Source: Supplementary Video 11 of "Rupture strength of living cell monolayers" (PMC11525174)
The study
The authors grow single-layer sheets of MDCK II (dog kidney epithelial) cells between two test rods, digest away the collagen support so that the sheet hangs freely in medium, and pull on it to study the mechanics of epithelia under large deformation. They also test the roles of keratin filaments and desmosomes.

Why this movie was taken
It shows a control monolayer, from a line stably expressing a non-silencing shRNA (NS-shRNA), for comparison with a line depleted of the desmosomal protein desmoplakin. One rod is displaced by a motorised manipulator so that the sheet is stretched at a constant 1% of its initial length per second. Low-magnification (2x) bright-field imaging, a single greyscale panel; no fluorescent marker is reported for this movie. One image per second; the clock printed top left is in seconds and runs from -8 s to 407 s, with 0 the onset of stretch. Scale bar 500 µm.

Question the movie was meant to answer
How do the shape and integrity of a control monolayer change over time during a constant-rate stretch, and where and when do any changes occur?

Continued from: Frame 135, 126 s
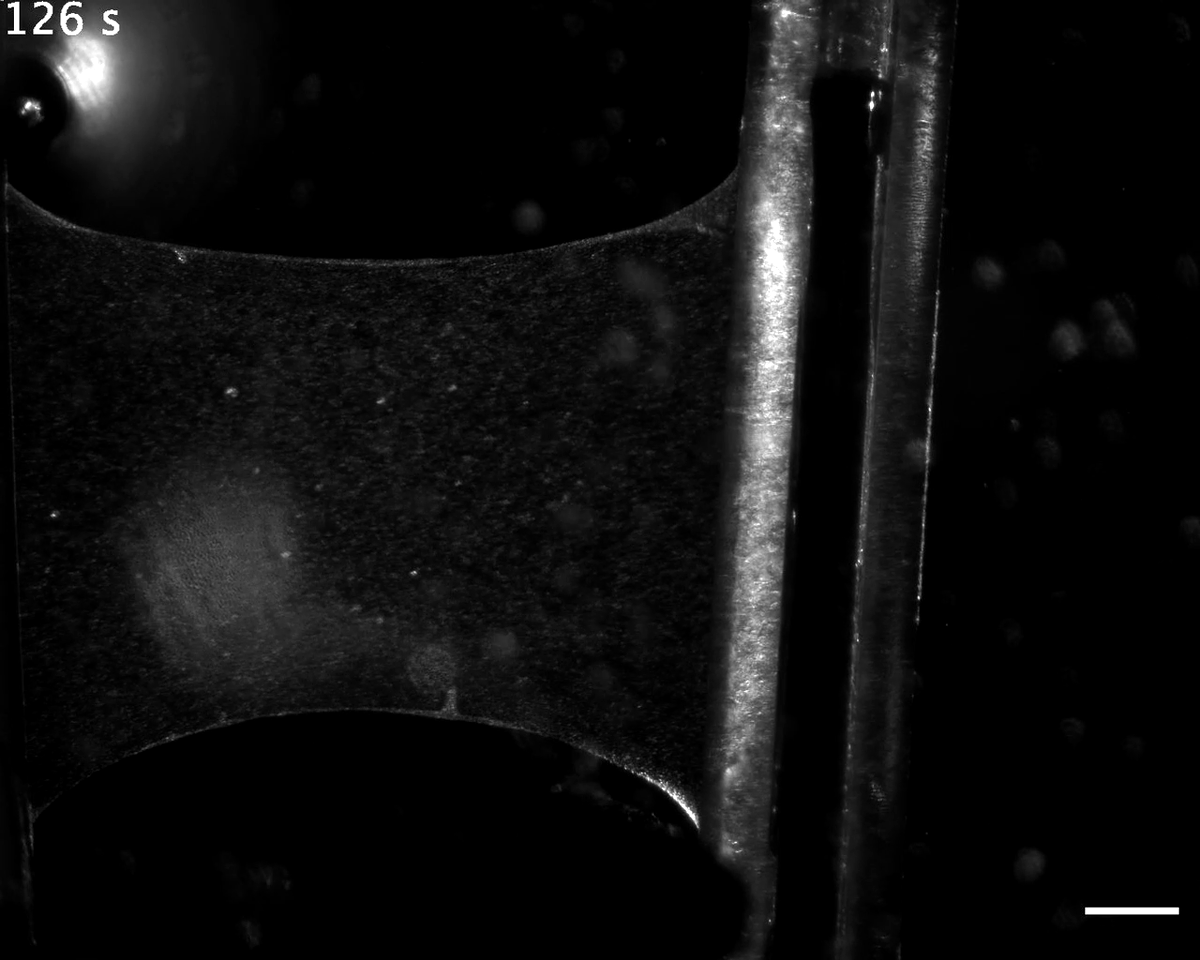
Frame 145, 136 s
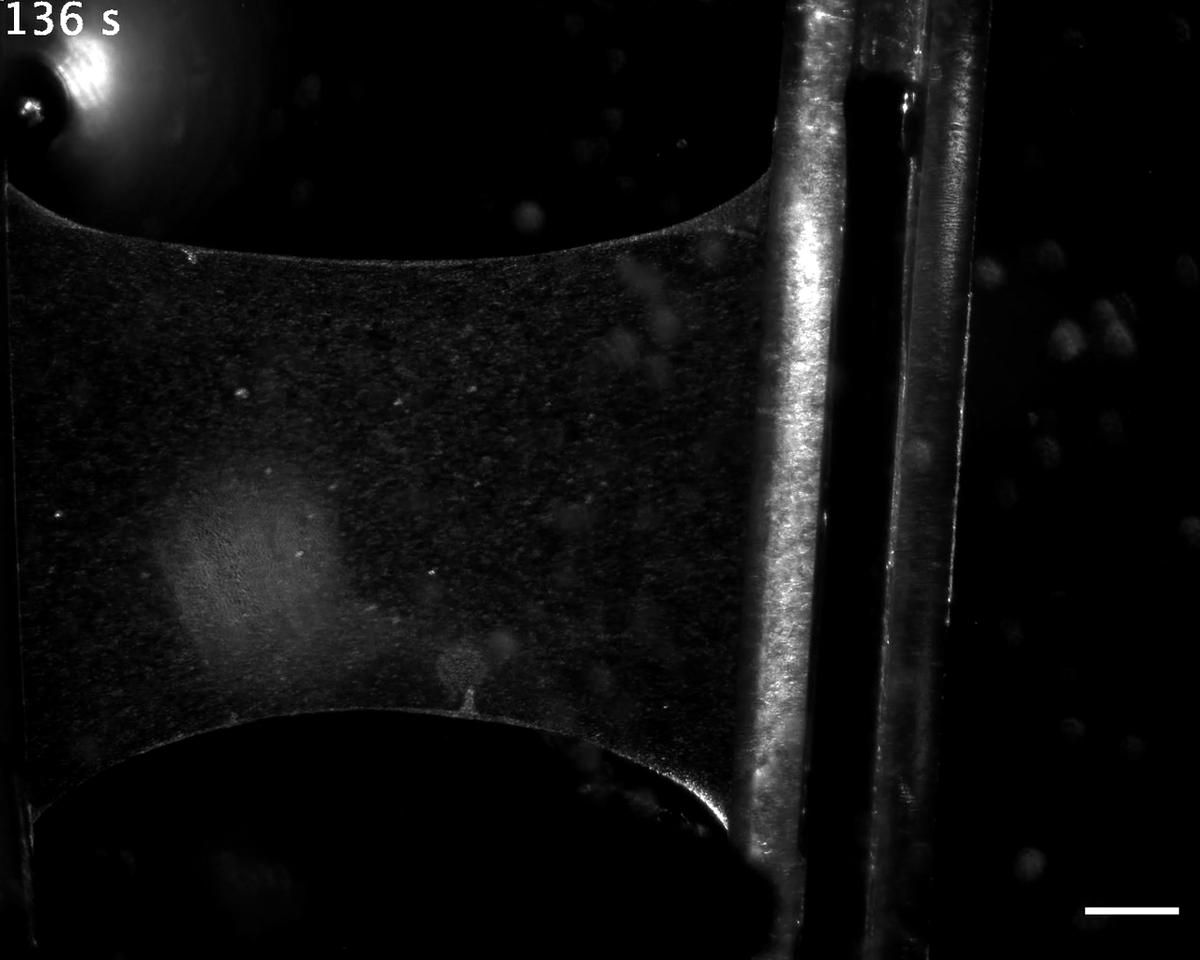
The control sheet's cells lose no cohesion at about 135% imposed strain, roughly 110% in the interior, and the tissue is still in the same steady stretching. The rod gap grows from about 3.8 to 4.0 mm, while interior specks and the lower-edge projection keep their fractional positions to within about 1% over these 10 s. No band yields abruptly. Specks beside the stationary rod still gain slowly on their even share, so gradual release or extra stretch at that attachment is not excluded. The waist remains 2.4 mm, so, at constant volume, cells would now average a little under half their starting thickness.

Cells along the free edges have neighbours on one side only, so small defects there could start a crack. Both rims nevertheless stay smooth, and neither the projection nor the folded corner has opened into a notch, suggesting that edge junctions can still pass load around such irregularities. Desmosome-linked keratin probably helps by spreading stress across many cells, but the similar appearance at 126 s gives no new evidence of which network carries it.

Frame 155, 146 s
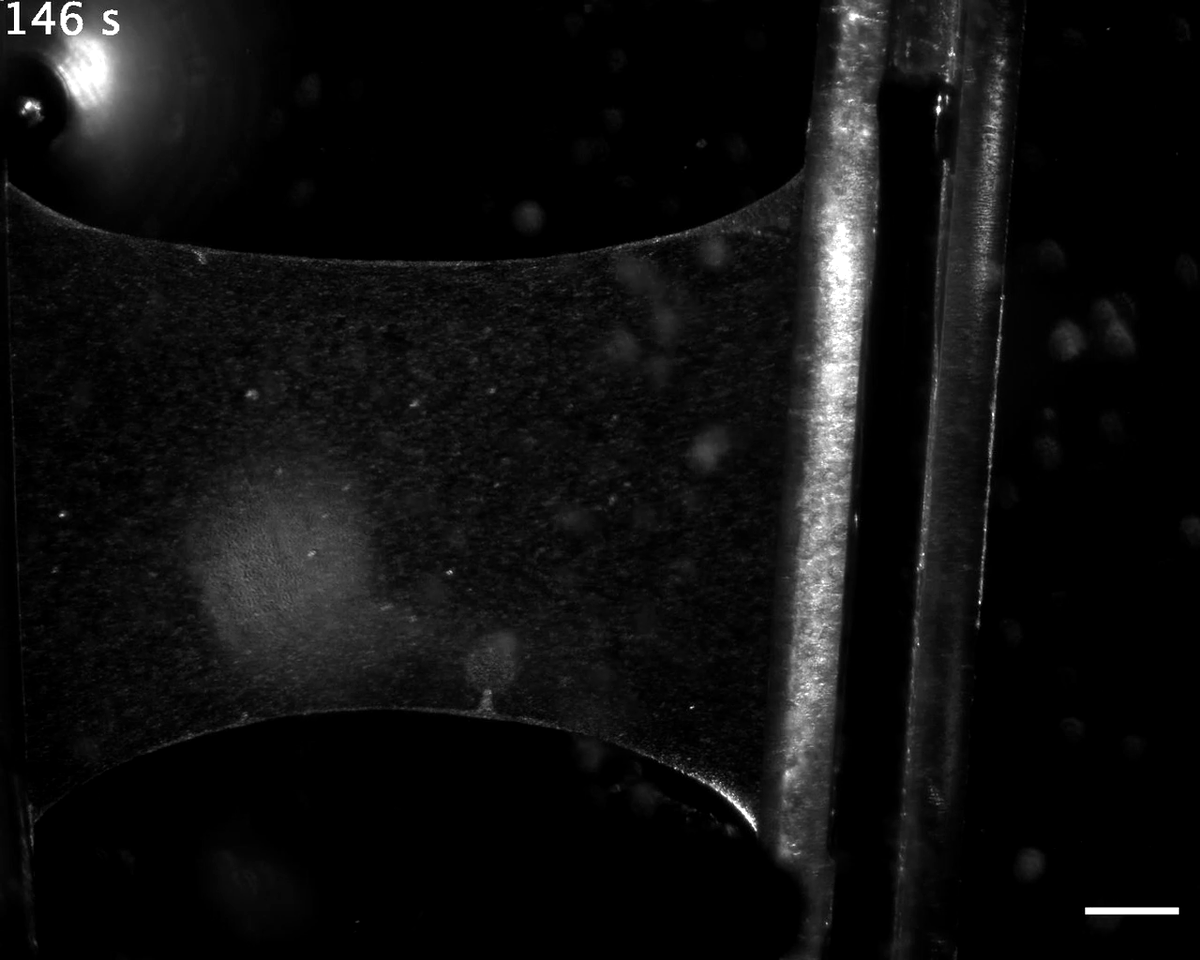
The control sheet's cells stay coupled at about 145% imposed strain, nearly 120% in the interior, and the middle keeps sharing the stretch evenly, so this line has not yet reached its limit. The rod gap grows from about 4.0 to 4.2 mm at the imposed rate, and tissue specks and the lower-edge projection hold their fractional positions to within about 1% over this interval. The waist remains 2.4 mm, which means sheet area is still rising and the cells are probably still thinning. Both rims stay smooth, and the folded corner has not opened.

A diffuse patch that appears over the tissue near the moving rod around 141 s barely moves while the tissue passes it, so it is probably out-of-focus debris rather than a lesion. A small bright speck that appears near the lower edge at about the same time does seem to travel with the tissue. It may be settled debris or a cell that has changed how it scatters light, but no hole or notch forms around it. Desmosome-linked keratin probably keeps supporting cohesion, though this interval does not test that.

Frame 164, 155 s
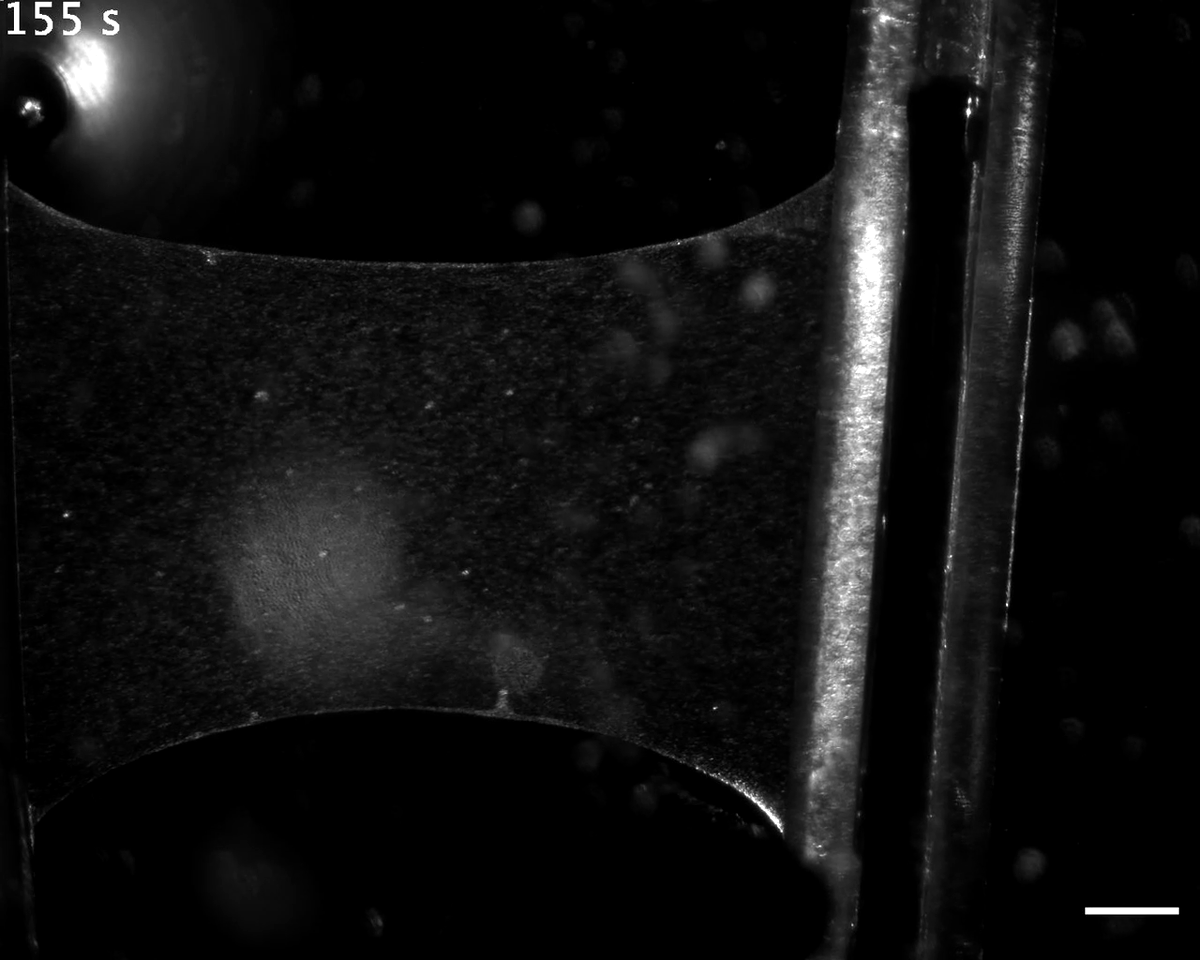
The control sheet's cells keep stretching together at about 155% imposed strain, roughly 125% in the interior, with no visible loss of cohesion. The rod gap grows from about 4.2 to 4.35 mm at the imposed rate, and interior specks move nearly in proportion to their distance from the stationary rod. Close to that rod they drift slightly faster than proportion would give, so about a tenth of the latest increment is gained near the attachments rather than in the middle. The waist stays near 2.4 mm, so cells are probably still thinning, to an average of roughly 45% of starting thickness if volume is conserved.

The small speck near the lower edge keeps its fractional position, which supports its being attached to the tissue, and no hole forms around it. New hazy patches near the moving rod do not move with the cells, so they are probably out-of-focus debris rather than damage. Both rims and the folded corner remain unbroken. Desmosome-linked keratin probably continues to share load between cells, though near-uniform extension alone cannot show this.

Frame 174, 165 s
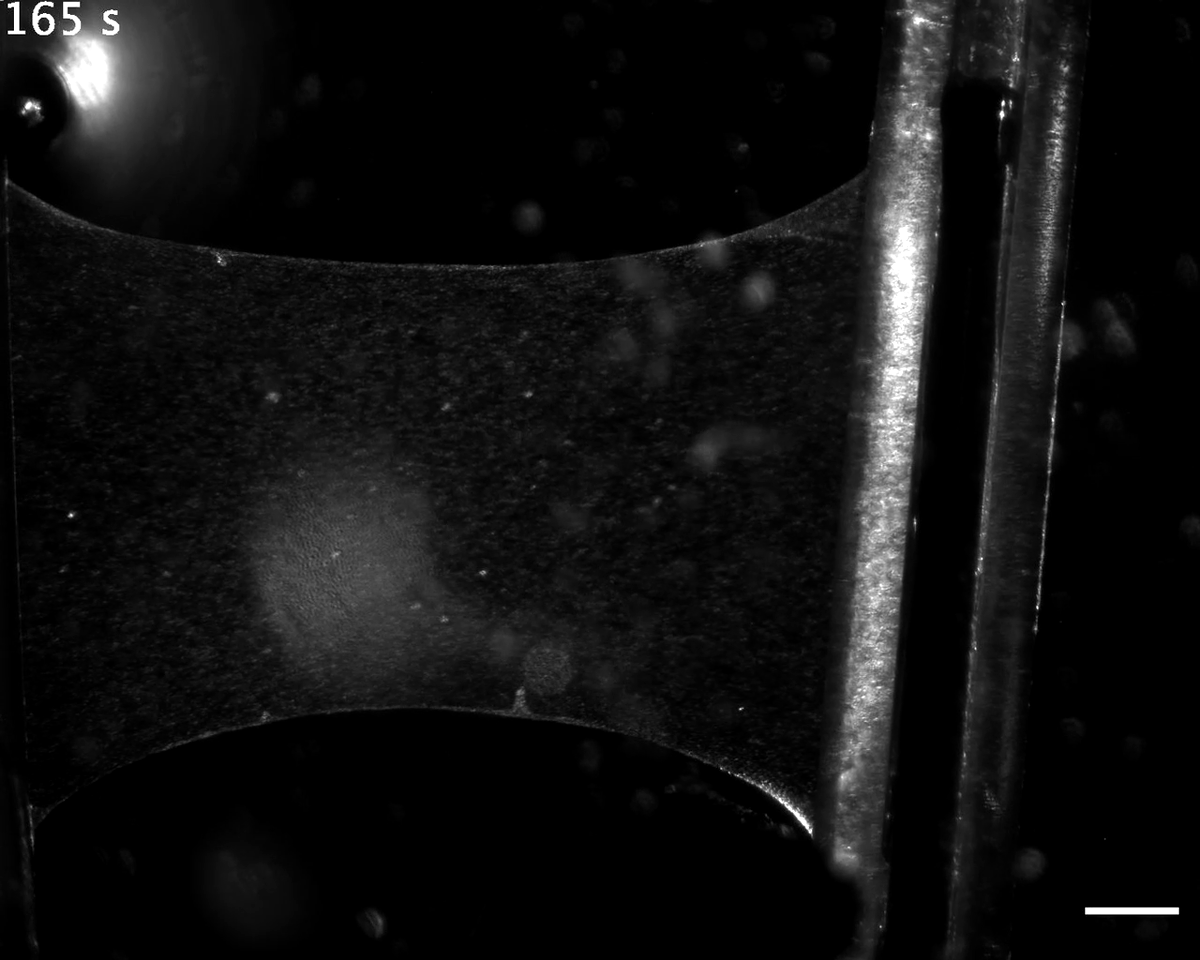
The control sheet's cells remain coupled at about 165% imposed strain, and extension is still steady, with no sign that the tissue is nearing failure. The rod gap grows from about 4.35 to 4.55 mm, roughly 4%. Interior cells have by now lengthened by only about 130%: most new length is still gained throughout the sheet, but a slow surplus has accumulated beside the rods. The bright speck that came out from the stationary rod's edge early in the stretch now lies about 300 µm from it, far beyond its even share, so tissue there has probably been peeling gradually or overstretching.

The waist stays close to 2.4 mm, so the cells are probably continuing to thin rather than converge sideways. A round patch above the lower-edge projection moves farther than the tissue beside it and nearly matches the rod's displacement, so it is probably out-of-focus light rather than a blister or opening hole. Both rims and the folded corner stay unbroken. Keratin anchored at desmosomes probably helps neighbours share this load, but continued cohesion alone cannot separate its contribution from that of actomyosin.

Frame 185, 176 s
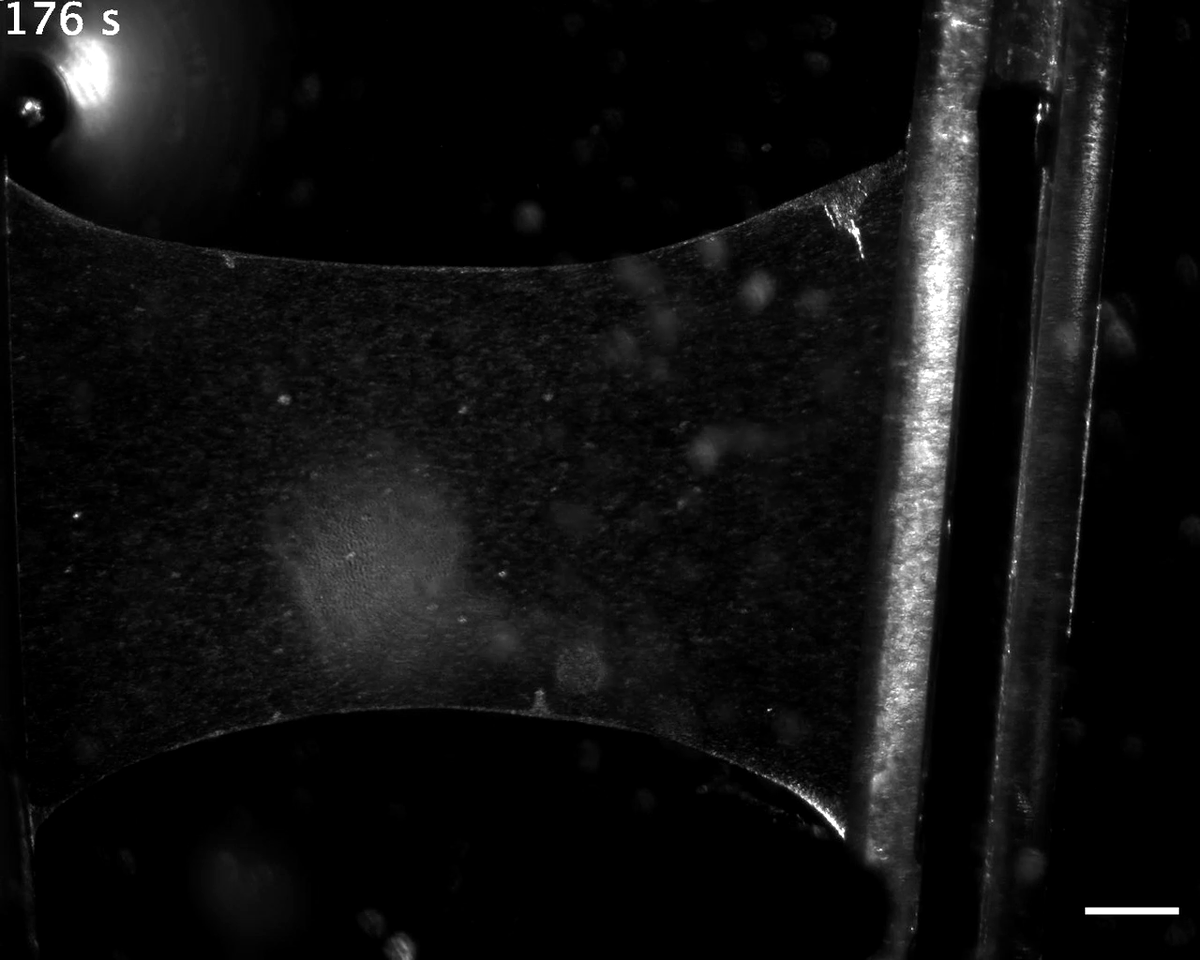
The first sudden local release in the control tissue occurs in the folded corner by the moving rod, at about 170% imposed strain. The fold line is intact at 169 s. Between 170 and 171 s the fold's end at the rod comes free, and the granular, strongly scattering layer recoils away from the rod; by 176 s it has gathered into ragged strands hanging from the free edge, which straightens. Its speed fits stored elastic tension released as the fold peels or tears at its rod end. Junctions are not resolved, so rupture between cells there cannot be separated from loss of grip on the rod. Corners and folds concentrate stress, so tissue there probably reaches its limit before the interior.

Tissue beneath and beside the clump still bridges to the rod, and no crack runs inward, which suggests that an overlying layer let go rather than the whole sheet. The rod gap reaches about 4.7 mm (175% imposed strain, roughly 140% in the interior), and the waist stays near 2.4 mm. The remaining junctions therefore still transmit load; desmosome-linked keratin may help by sharing it around the damage.

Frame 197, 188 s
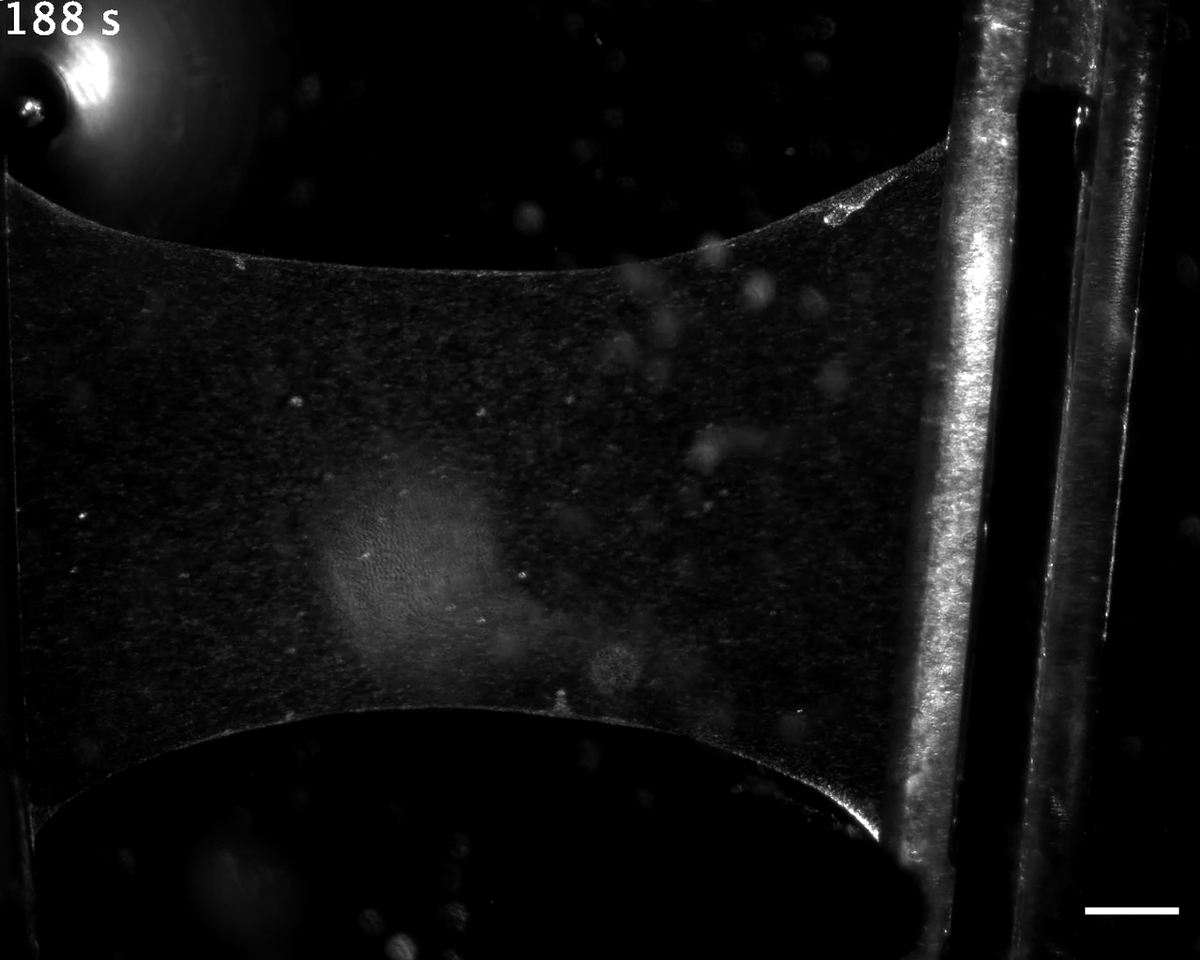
The freed tissue in the folded corner is now retracting, while the sheet beside it stays continuous under about 187% imposed strain, nearly 150% in the interior. From 176 to 188 s the ragged strands gather into a looped tongue whose free tip swings away from the rod, shortens and comes to lie along the free edge. This is probably a flap of the fold, released at one end and pulled in by stored elastic tension and actomyosin contraction. Retraction over several seconds suggests viscous drag or cortical remodelling slows it. Granular tissue remains where the flap lay and the edge still reaches the rod, which strengthens the view that a fold or flap detached rather than the whole sheet rupturing.

Elsewhere no jump in position follows the release. As the gap reaches about 4.9 mm, interior specks still spread evenly, though the share gained beside the rods is slowly rising. The waist stays near 2.4 mm. The load-bearing junctions therefore tolerate this local release without a spreading crack, probably aided by desmosome-linked keratin.

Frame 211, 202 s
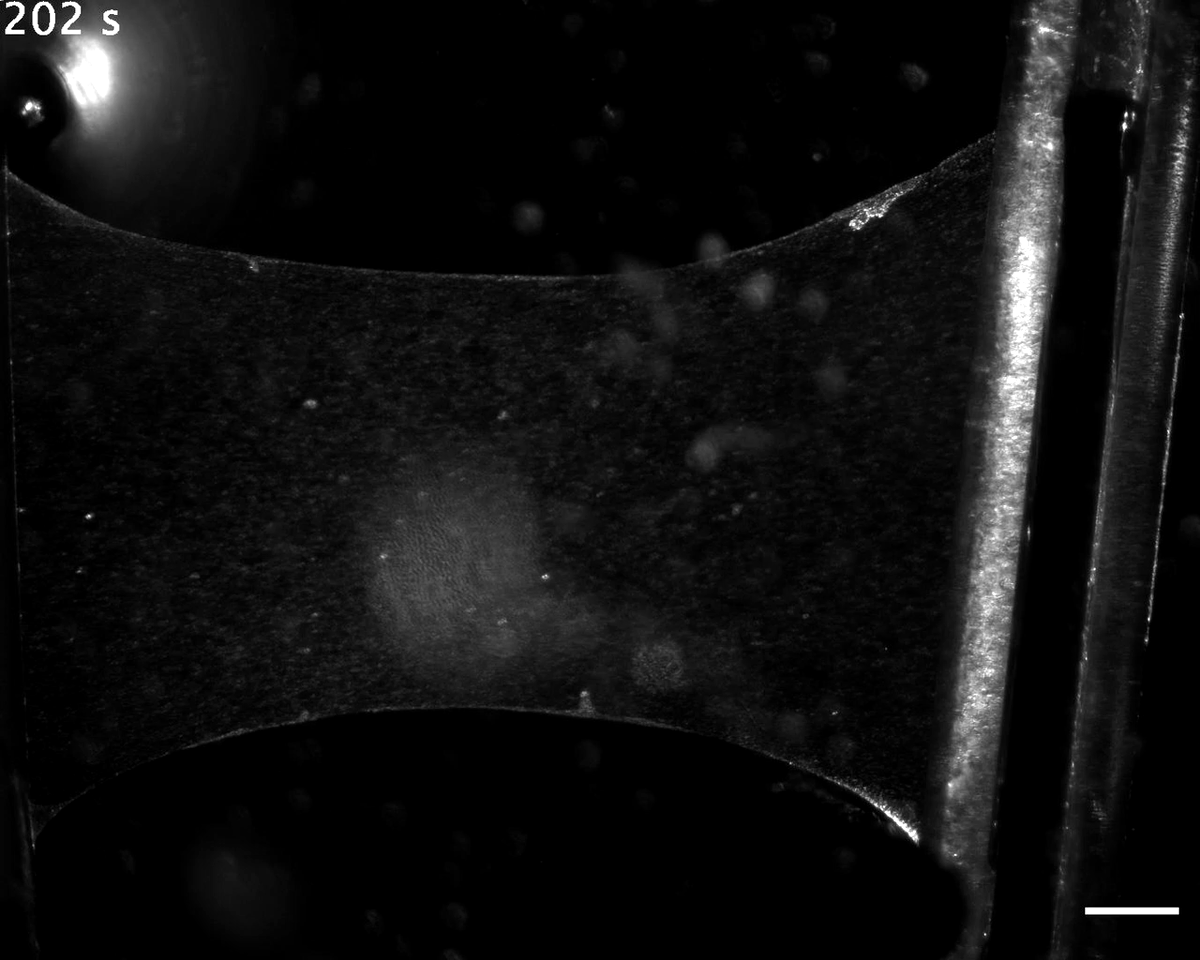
The imposed stretch reaches about three times the starting length (gap about 5.1 mm, roughly 200% strain), but the control sheet's interior cells have lengthened by only about 155%, and the ends are beginning to give more. At the stationary rod a new speck comes out from the rod's edge at about 186 s and moves into the span while the rod line stays fixed. Tissue that had been on or behind the rod is therefore probably peeling or sliding off it. Specks across the middle still spread evenly, so no weak band forms there, and the detached fold has not started a spreading crack.

The freed tongue keeps remodelling: its open loop closes into a shorter, ragged, strongly scattering clump. It is probably slack tissue crumpling and contracting through its own actomyosin, largely outside the load path, while the underlying edge stays continuous to the rod. This change is slower than the initial release, as expected once the stored elastic tension is spent.

The waist is now just under 2.4 mm. Cells are probably still thinning, with little lateral convergence; intact desmosome-keratin coupling could help the tissue tolerate this flaw.

